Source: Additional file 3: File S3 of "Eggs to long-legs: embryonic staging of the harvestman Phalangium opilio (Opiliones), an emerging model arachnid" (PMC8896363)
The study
The authors build a staging system for embryos of the daddy-long-legs Phalangium opilio, an arachnid, using live imaging, fixed and stained embryos, and synchronous clutches followed from egg laying onwards.

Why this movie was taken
To follow the external form of living, unmanipulated embryos through the transparent vitelline membrane. Three embryos of one clutch are shown side by side, cropped from the same microscope view. According to the caption: left, ventral view, head to the right; centre, lateral view, head to the right; right, ventral view, head to the left. Eggs were kept 3 days at 26 °C, had the opaque chorion removed with bleach, and were filmed under halocarbon oil on a stereomicroscope at about 20-22 °C, where development is slower. There is no stain or fluorescent marker; colours are natural. Pictures were taken every 15 min; the printed clock runs from 0 to 142 h of filming (its first digit is cropped at left). No scale bar; an egg is about 550 µm across.

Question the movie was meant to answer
How do the surface, shape and visible parts of the embryo change over this period, and when?

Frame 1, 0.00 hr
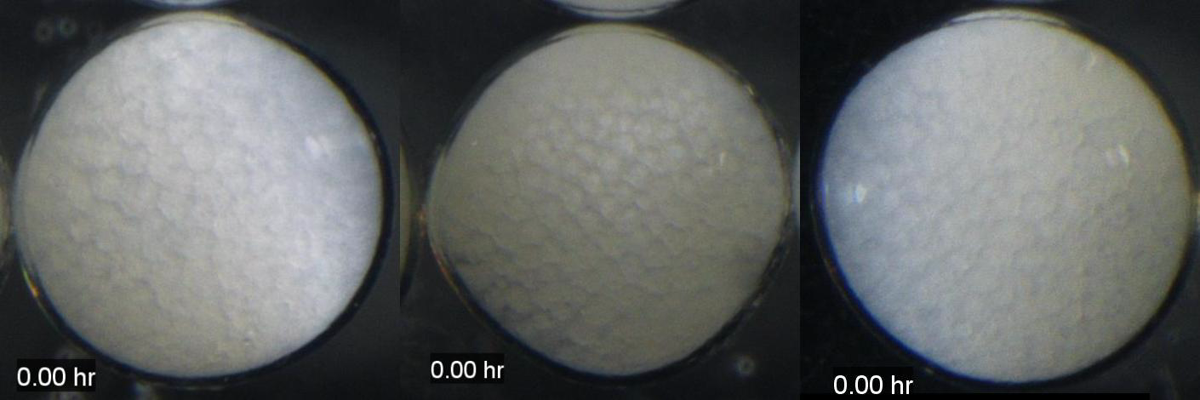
Each egg is a harvestman embryo that must turn a yolk-filled sphere into a segmented, long-legged animal, using maternal yolk as building material and fuel. In arachnids generally, cleavage products form a thin blastoderm over the yolk. Cells then gather on the future ventral side, some move inward, and the resulting germ band lengthens, segments and buds limbs. The clear vitelline membrane is left in place, so these three siblings can be followed with their normal confinement. With no label, contrast comes from surface relief and from how pale, yolky material scatters light, so the movie can time shape changes but cannot identify cell fates.

At the start, all three embryos are at an early stage, before any visible body plan: they nearly fill their membranes and show no germ band, segment furrows or limb buds. Their surfaces are cobbled with low, rounded domes, roughly 40–50 µm apart judging from egg size, separated by shallow grooves. These are probably large yolk-rich cells, or yolk masses bulging beneath a very thin blastoderm; in a spider, yolk-laden blastoderm cells are also about 50 µm long (PMC4982120). Nuclei are not visible to decide. The left embryo is smoother headward, which could hint at finer cells there, but the right embryo is not, and uneven lighting explains it equally well. The axes therefore rest on the caption, not on visible anatomy.

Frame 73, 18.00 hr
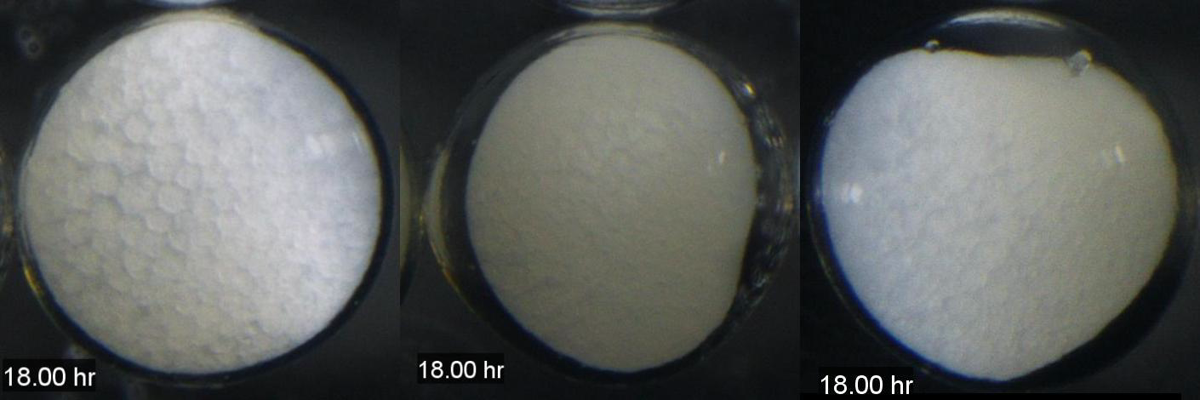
The embryos are probably finishing the blastoderm while fluid collects between embryo and vitelline membrane. The lateral embryo begins to pull away from its membrane within about 3 h, at the head and tail ends, and its mean diameter falls by about 10% by 18 h. The right-hand embryo follows at about 7–9 h, and its flank flattens, then dips slightly inward by 18 h. Because the membranes keep their size, the embryos probably expel fluid and compact, as spider embryos do when blastoderm formation is completed (PMC4982120); water loss under oil is an alternative.

The lateral embryo also loses much of its cobbling, as expected if division and spreading build a finer surface layer over the yolk. The right-hand embryo smooths only along the flattened flank and tailward; its headward domes hardly change, so smoothing starts regionally. The left sibling still fills its visible outline, and its rearward domes grow sharper, so either clutch-mates differ in timing or its gap lies along our line of sight.

With domes lasting rearward in one sibling and headward in the other, the relief gives no support for finer cells at the head. No germ disc or band can yet be identified.

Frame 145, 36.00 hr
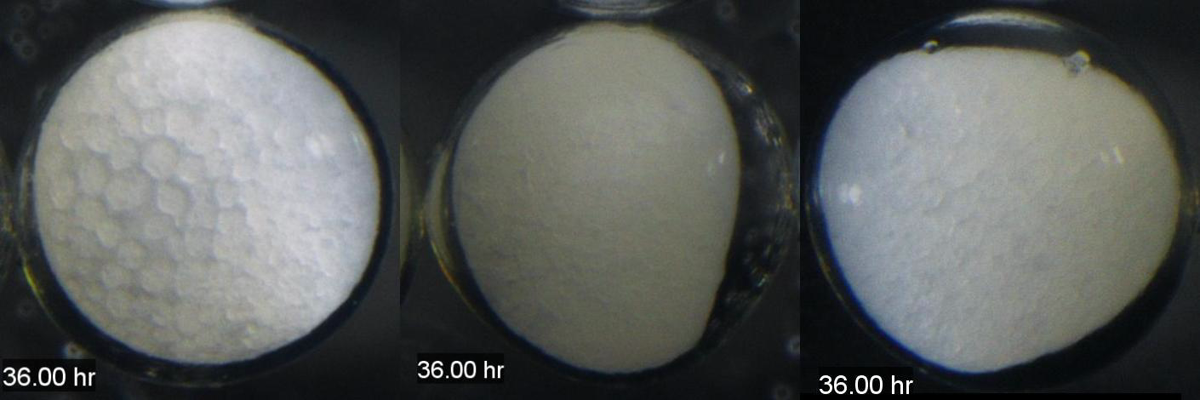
The surface of the left embryo is separating into two territories. Its rearward domes become fewer, broader and more sharply polygonal, reaching roughly 60 µm across, while headward the relief stays fine. If smaller cells were simply spreading everywhere, the domes should shrink. Instead, surface cells are probably leaving or thinning over the rear and exposing large yolk-rich cells or yolk masses, which may also merge or swell. Denser headward cells would fit early gathering of embryonic tissue, but no germ disc has a clear edge yet, and the lighting still favours that side.

This embryo also draws away from its membrane at the tail from about 27–30 h, which supports a timing difference between siblings, although its coarsening is not just a delayed version of their smoothing.

The lateral embryo keeps nearly the same length but slides tailward, enlarging the head-end gap as the tail-end gap narrows, so fluid is mostly redistributing rather than still being expelled. The right-hand embryo's dip relaxes to a flat flank, arguing against continuing water loss.

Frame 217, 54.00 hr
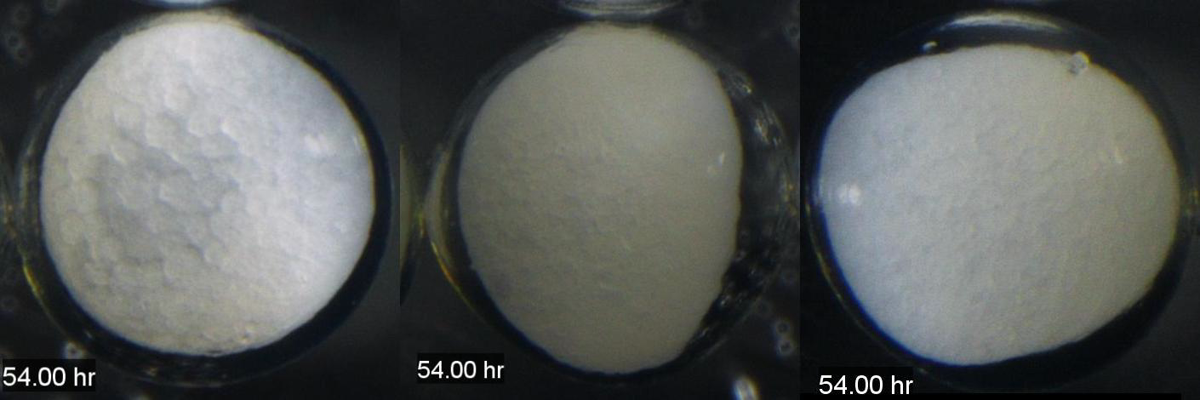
The left embryo is now changing its coarse rear territory: the large domes stand farther apart while a lower, duller surface opens between them. From about 42 h they become separate islands, and their spacing grows from roughly 60 µm to about 75 µm. The domes still stand out clearly at 54 h, so they are not yet being levelled. The surface between them has probably thinned or sunk as its cells moved away, or the domes have rounded up and pulled apart; no labelled nuclei or depth view can decide.

Towards the flanks fewer domes stand out and the surface becomes finer, so the territory narrows around a central patch. Its headward edge hardly advances, so a simple head-to-tail sweep is unlikely. The patch might mark sinking cells, but I cannot call it gastrulation.

This embryo also draws in by about 3%, mostly after 50 h, widening its gap around much of the circumference.

The right-hand embryo smooths further and its flattened flank rounds out, while the lateral embryo's headward face becomes slightly uneven, perhaps through local surface contraction or the first outgrowth of tissue there. None yet shows a clear germ band, segments or limb buds.

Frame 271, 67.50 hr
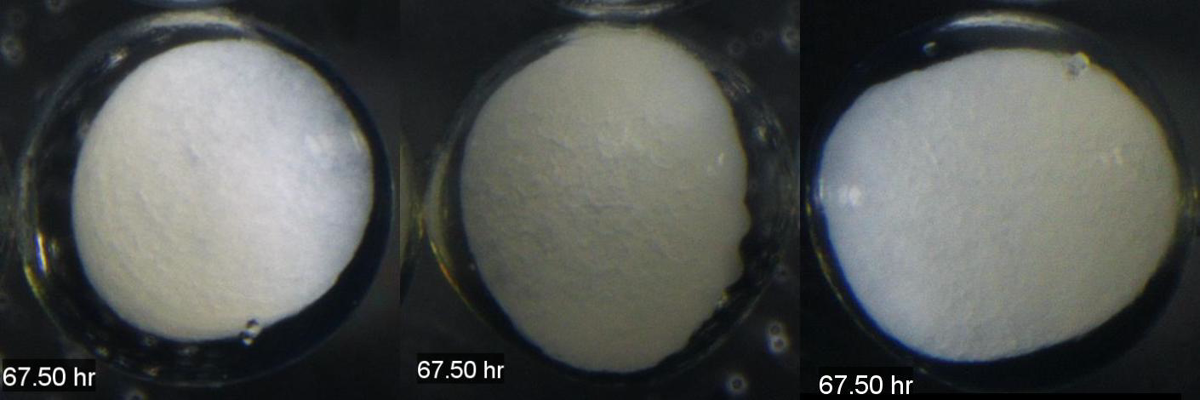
The left embryo is closing a finer surface layer over its last exposed large yolk-rich cells or yolk masses. The coarse patch shrinks from its rim inward: domes at the edge vanish first, only a small cluster remains by about 60–61 h, and a tiny pit by 67.5 h. Closure from all sides suggests epiboly-like spreading of small cells, though domes may also be sinking. The pit could be a site of internalization, but I cannot see cells entering it. The front now converges, where at 54 h its headward edge had hardly moved.

Meanwhile, this embryo's diameter falls by roughly 10%, mostly enlarging the tail-end gap, so it probably expels fluid as the surface seals.

The lateral embryo is probably raising its first limb buds. Shallow lobes appear along its headward face from about 58–60 h, and by 67.5 h at least three rounded lobes stand in one row, roughly 70–90 µm apart. Even spacing and similar size fit serial limb buds on a germ band seen edge-on better than contraction or bulging yolk cells, though no segments can be seen. In this species limb buds mark stage 8 (PMC13085155). Its flank roughens, perhaps as surface cells thin over yolk beside the band. The right embryo changes little beyond further smoothing.

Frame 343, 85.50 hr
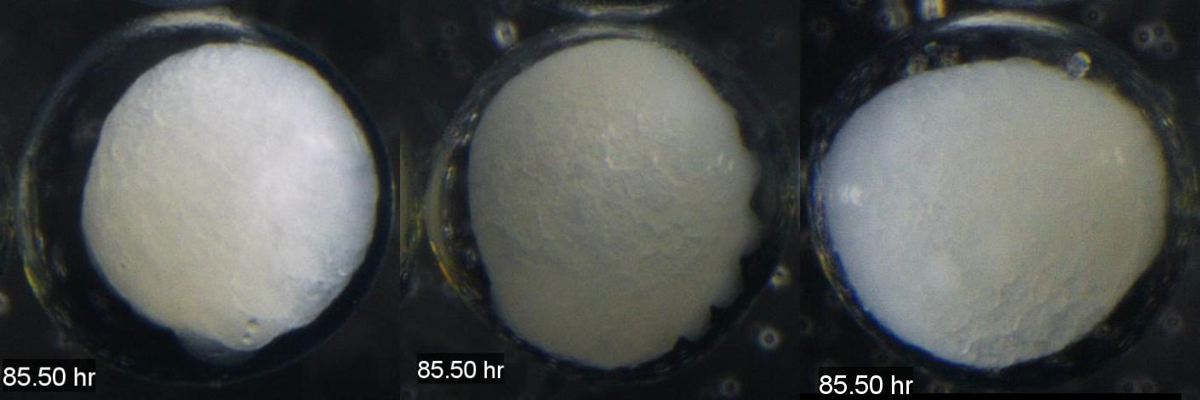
The embryos are entering limb-bud formation, so a germ band is probably already in place although its edges cannot be seen. The lateral embryo leads: its row of lobes deepens and gains members toward one end, giving five or six evenly spaced lobes that hold their places in the row. Such order fits limb buds on successive segments.

The left embryo first finishes sealing: its pit fades by about 73 h and the ventral face turns smooth. That weakens the pit as a lasting internalization site and favours simple closure. From about 78 h one flank bulges outward, and by 85.5 h a clearer swelling lies beside the first; these are probably its first limb buds, though blisters cannot yet be ruled out.

The right embryo develops round pale spots on its face, one from about 75–79 h and a second beside it by about 83 h. They are probably limb buds seen end-on, where thicker tissue hides less of the light, but yolk showing through is possible.

Low domes also return, along one flank of the right embryo from about 70 h and on opposite flanks of the left from about 79 h, while the face between stays smooth. Probably embryonic cells have gathered ventrally and thinned over large yolk-rich cells or yolk masses beside the band.

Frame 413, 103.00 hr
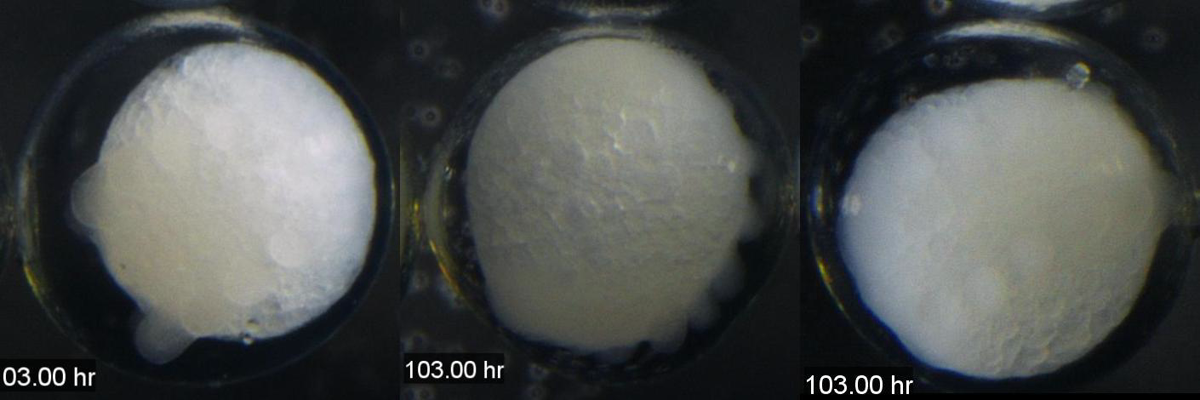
The embryos are growing limb buds in rows, and the ventral face between the rows can now be recognised. In the right embryo, round pale spots about 50 µm wide line up beside the coarse flank, and others appear near the opposite flank from about 88 h. Two rows facing each other across smooth tissue are what paired limb buds seen end-on should look like, with the germ band between them. Coarse domes lie outside both rows: one flank's spread and sharpen, and small ones emerge on the other near the head from about 91 h. They are probably yolk-rich tissue outside the band.

The left embryo's flank swellings lengthen into translucent, rounded buds, and another rises at its tail end from about 91–94 h, while pale spots appear in two groups on its face. The lateral embryo's lobes grow rounder and clearer. This increasing clarity suggests that the buds fill with yolk-poor cells as they protrude, probably epidermis around mesoderm, while the yolk stays in the trunk.

The right embryo also contracts by about 5%: it tapers at both ends near 94–97 h, then pulls in at the head end by 103 h. Fluid expulsion or tension along the band could do this.

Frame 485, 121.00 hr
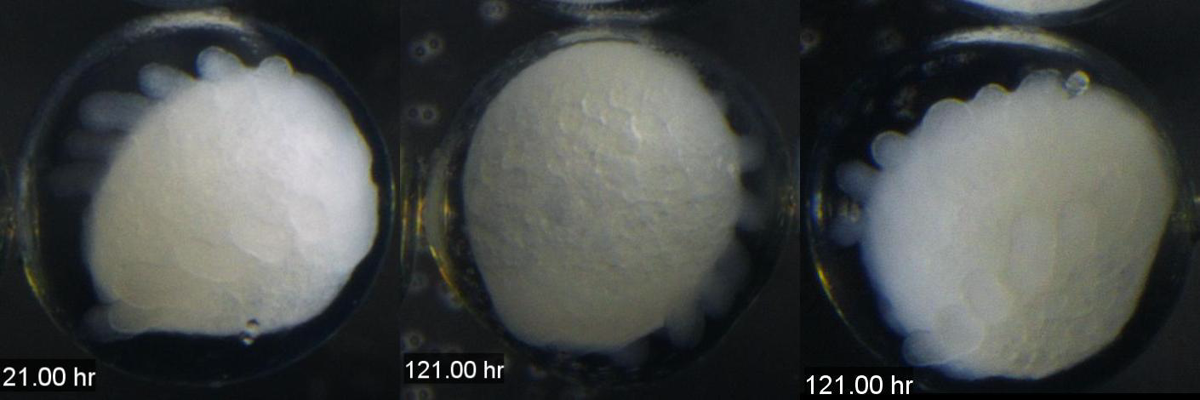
The embryos are lengthening their paired limb buds, and several now become fingers standing clear of the trunk. Elongation probably combines ectodermal growth with mesoderm filling, neither resolved here.

In the left embryo, rounded buds on the ventral face reach the flank's edge by about 109–115 h. By 121 h, about five stand in series there, the longest projecting roughly 80–90 µm. Part of this sudden exposure comes from the embryo rolling: both limb rows shift the same way by roughly 55–70 µm after 103 h while marks on the membrane stay put, and the coarse flank beside the emerging row passes out of sight. Growth adds the rest.

The right embryo shows one row in profile and a second across its face, where the pale spots enlarge from round into oblong buds. Its buds also shift toward the head, so turning contributes here too. The smooth tissue between the rows is probably the ventral germ band, and a fainter, curved bud now shows behind the others, toward the tail.

The lateral embryo's buds lengthen while its cobbled flank persists, probably yolk-rich tissue outside the band. Individual limbs cannot yet be named.

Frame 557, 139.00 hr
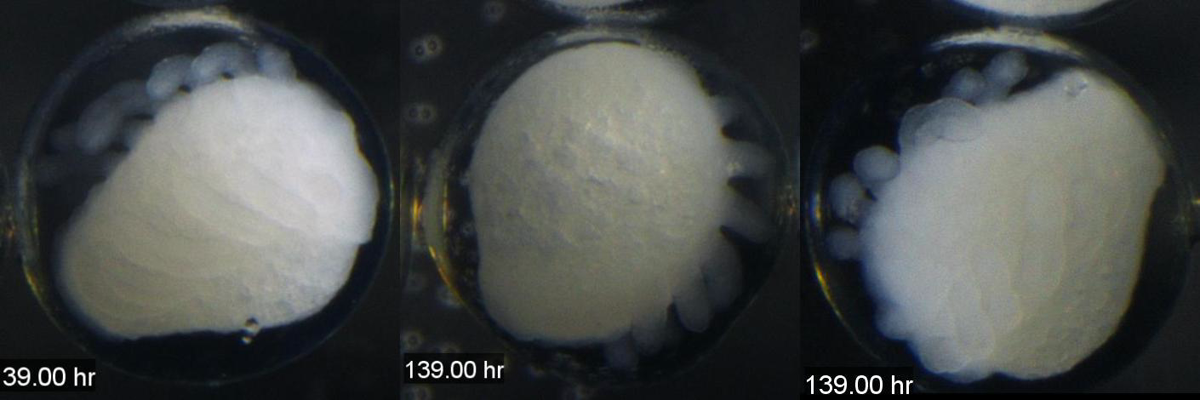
The embryos are lengthening their limb buds and reshaping the yolk-filled trunk beneath them. The lateral embryo shows this best in profile: its blunt buds become separate fingers about 70–80 µm long, while its cobbled flank persists and the side away from the limbs becomes slightly indented. Epidermal growth around a mesodermal core probably drives the elongation. In the left embryo the limbs curve and look faintly beaded by 139 h, which could be early leg articles but could also be overlapping limbs.

The left embryo's limb-bearing flank straightens, especially after about 130 h, while its trunk extends toward the tail end, and the right embryo's upper flank flattens by 139 h. Tissue tension or body bending probably displaces yolk. Rolling adds to this: the left embryo's limbs shift by a further 60 µm or so, and its rearmost bud passes from profile onto the face at about 127–133 h.

On both ventral views, the oblong buds of the row facing us lengthen into long parallel limbs lying against the trunk; in the left embryo two of them grow from roughly 100–125 µm to 155–170 µm. Each keeps a rounded tip and its place in the row, so these are limbs and not segment ridges. Pressed flat under the membrane, they probably have no room to grow outward.

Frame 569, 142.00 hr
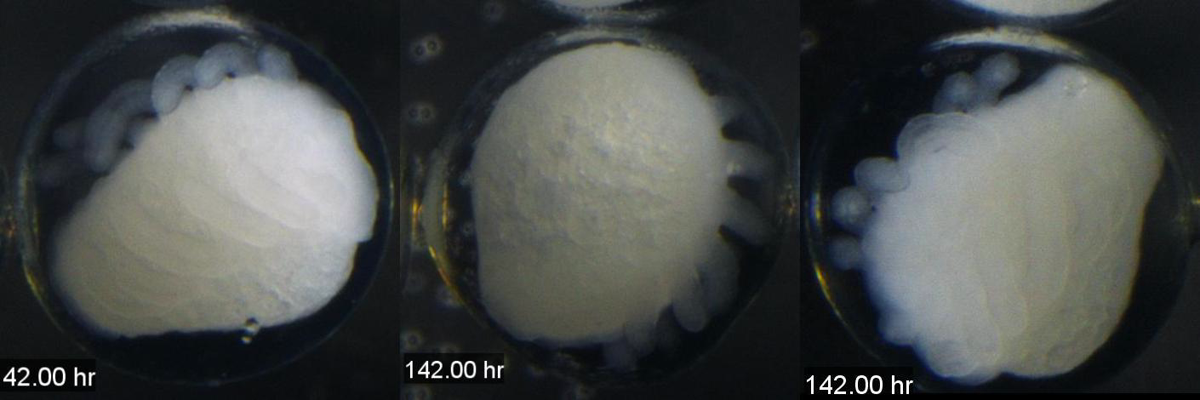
The embryos are still shaping their limb buds, but three hours at this cool temperature brings only refinement: the number of visible buds and the overall body form hardly change. In the left embryo, the limbs along the flank bend into clearer hooks around a paler interior. Uneven growth of the limb epidermis probably drives the bending, with the membrane limiting outward extension. Their outlines now look like continuous curved tubes, so the beading I noted at 139 h is weak evidence for leg articles.

In the right embryo, a broad translucent lobe on the head-side flank loses its two-humped outline and becomes one smooth arch by about 141 h, with curved inner folds. It holds one place in the limb row and arose there as a simple bud, so it is probably a limb bending over itself, seen from the side. The neighbouring bud changes from round to oval, through growth or tilting.

The long limbs lying across its trunk stay in place with slightly clearer outlines. The lateral embryo's fingers stay nearly unchanged, and its flank remains uneven. The recording ends with limb outgrowth still under way.

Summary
A harvestman embryo turns a yolk-filled sphere into a limbed body by spreading small cells over the yolk, gathering them into a germ band, and pushing out limbs. At 0 h all three siblings are cobbled spheres that nearly fill their membranes. Between 3 and 30 h they draw away from the membrane at different times, probably by expelling fluid. The lateral embryo smooths early and the right one more gradually. The left instead exposes polygonal domes about 60 µm across by 36 h, probably yolk-rich cells. They stand apart by 54 h, and fine surface closes over them from all sides by about 67–73 h, as the embryo contracts by a further 10%. Limb buds begin as a row of evenly spaced lobes in the lateral embryo from about 60 h, and as flank swellings and round pale spots in the other two from about 75–85 h. By 103 h the right embryo's buds lie in two rows with smooth tissue between, and by 121 h several are fingers. Until 142 h the limbs lengthen; some curve into hooks and others lie flat against the trunk as long parallel limbs, while the left and right trunks flatten along one flank. The mechanisms are inferred, because no nuclei or cell types are labelled.

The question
The movie answers this partly. It times external change: cobbled sphere (0 h), separation from the membrane with smooth or coarse surfaces (36 h), closure of the left embryo's ventral surface (67–73 h), first limb buds (about 60 h in the lateral embryo, 75–85 h in the others), paired bud rows (103 h), finger-like limbs (121 h), then long, curved limbs on a reshaped trunk (142 h). All this is at about 20–22 °C, after 3 days at 26 °C. Gastrulation, the germ-band edge, the start of segmentation and the identity of each limb are not resolved. Rolling also mixes with growth, especially as limbs enter profile at 109–121 h. Three siblings that differ in timing and view give approximate stage times, not sharp ones.

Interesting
1. Coarse domes in the left embryo enlarge, move apart, then disappear inward from the rim (36–67.5 h). This could be epiboly-like closure over yolk cells or sinking of those cells. I am confident of the convergence, not the mechanism. Live nuclear and membrane labelling, with optical sections, would separate them.

2. The siblings may follow one program with a time offset. The lateral embryo leaves its membrane about 25 h before the left one (3 h against 27–30 h) and shows limb buds about 20 h earlier (60 h against 78–85 h). Viewing angle also affects when buds are noticed, since profile shows them best, and the right embryo (7–9 h, then 75–83 h) does not fit a constant offset. Confidence is low with three embryos; filming many clutch-mates in one orientation, then fixing and staining nuclei at matched times, would test it.

3. Limb buds start almost as opaque as the trunk and turn translucent as they protrude, so yolk-poor tissue probably fills them while yolk stays behind. As limbs lengthen, the left and right trunks flatten, perhaps because germ-band tension displaces yolk. I am fairly sure of the translucency and unsure of tension, since rolling contributes. Sections would check yolk content; laser cuts beside the limb rows, with multi-view imaging, would test tension.

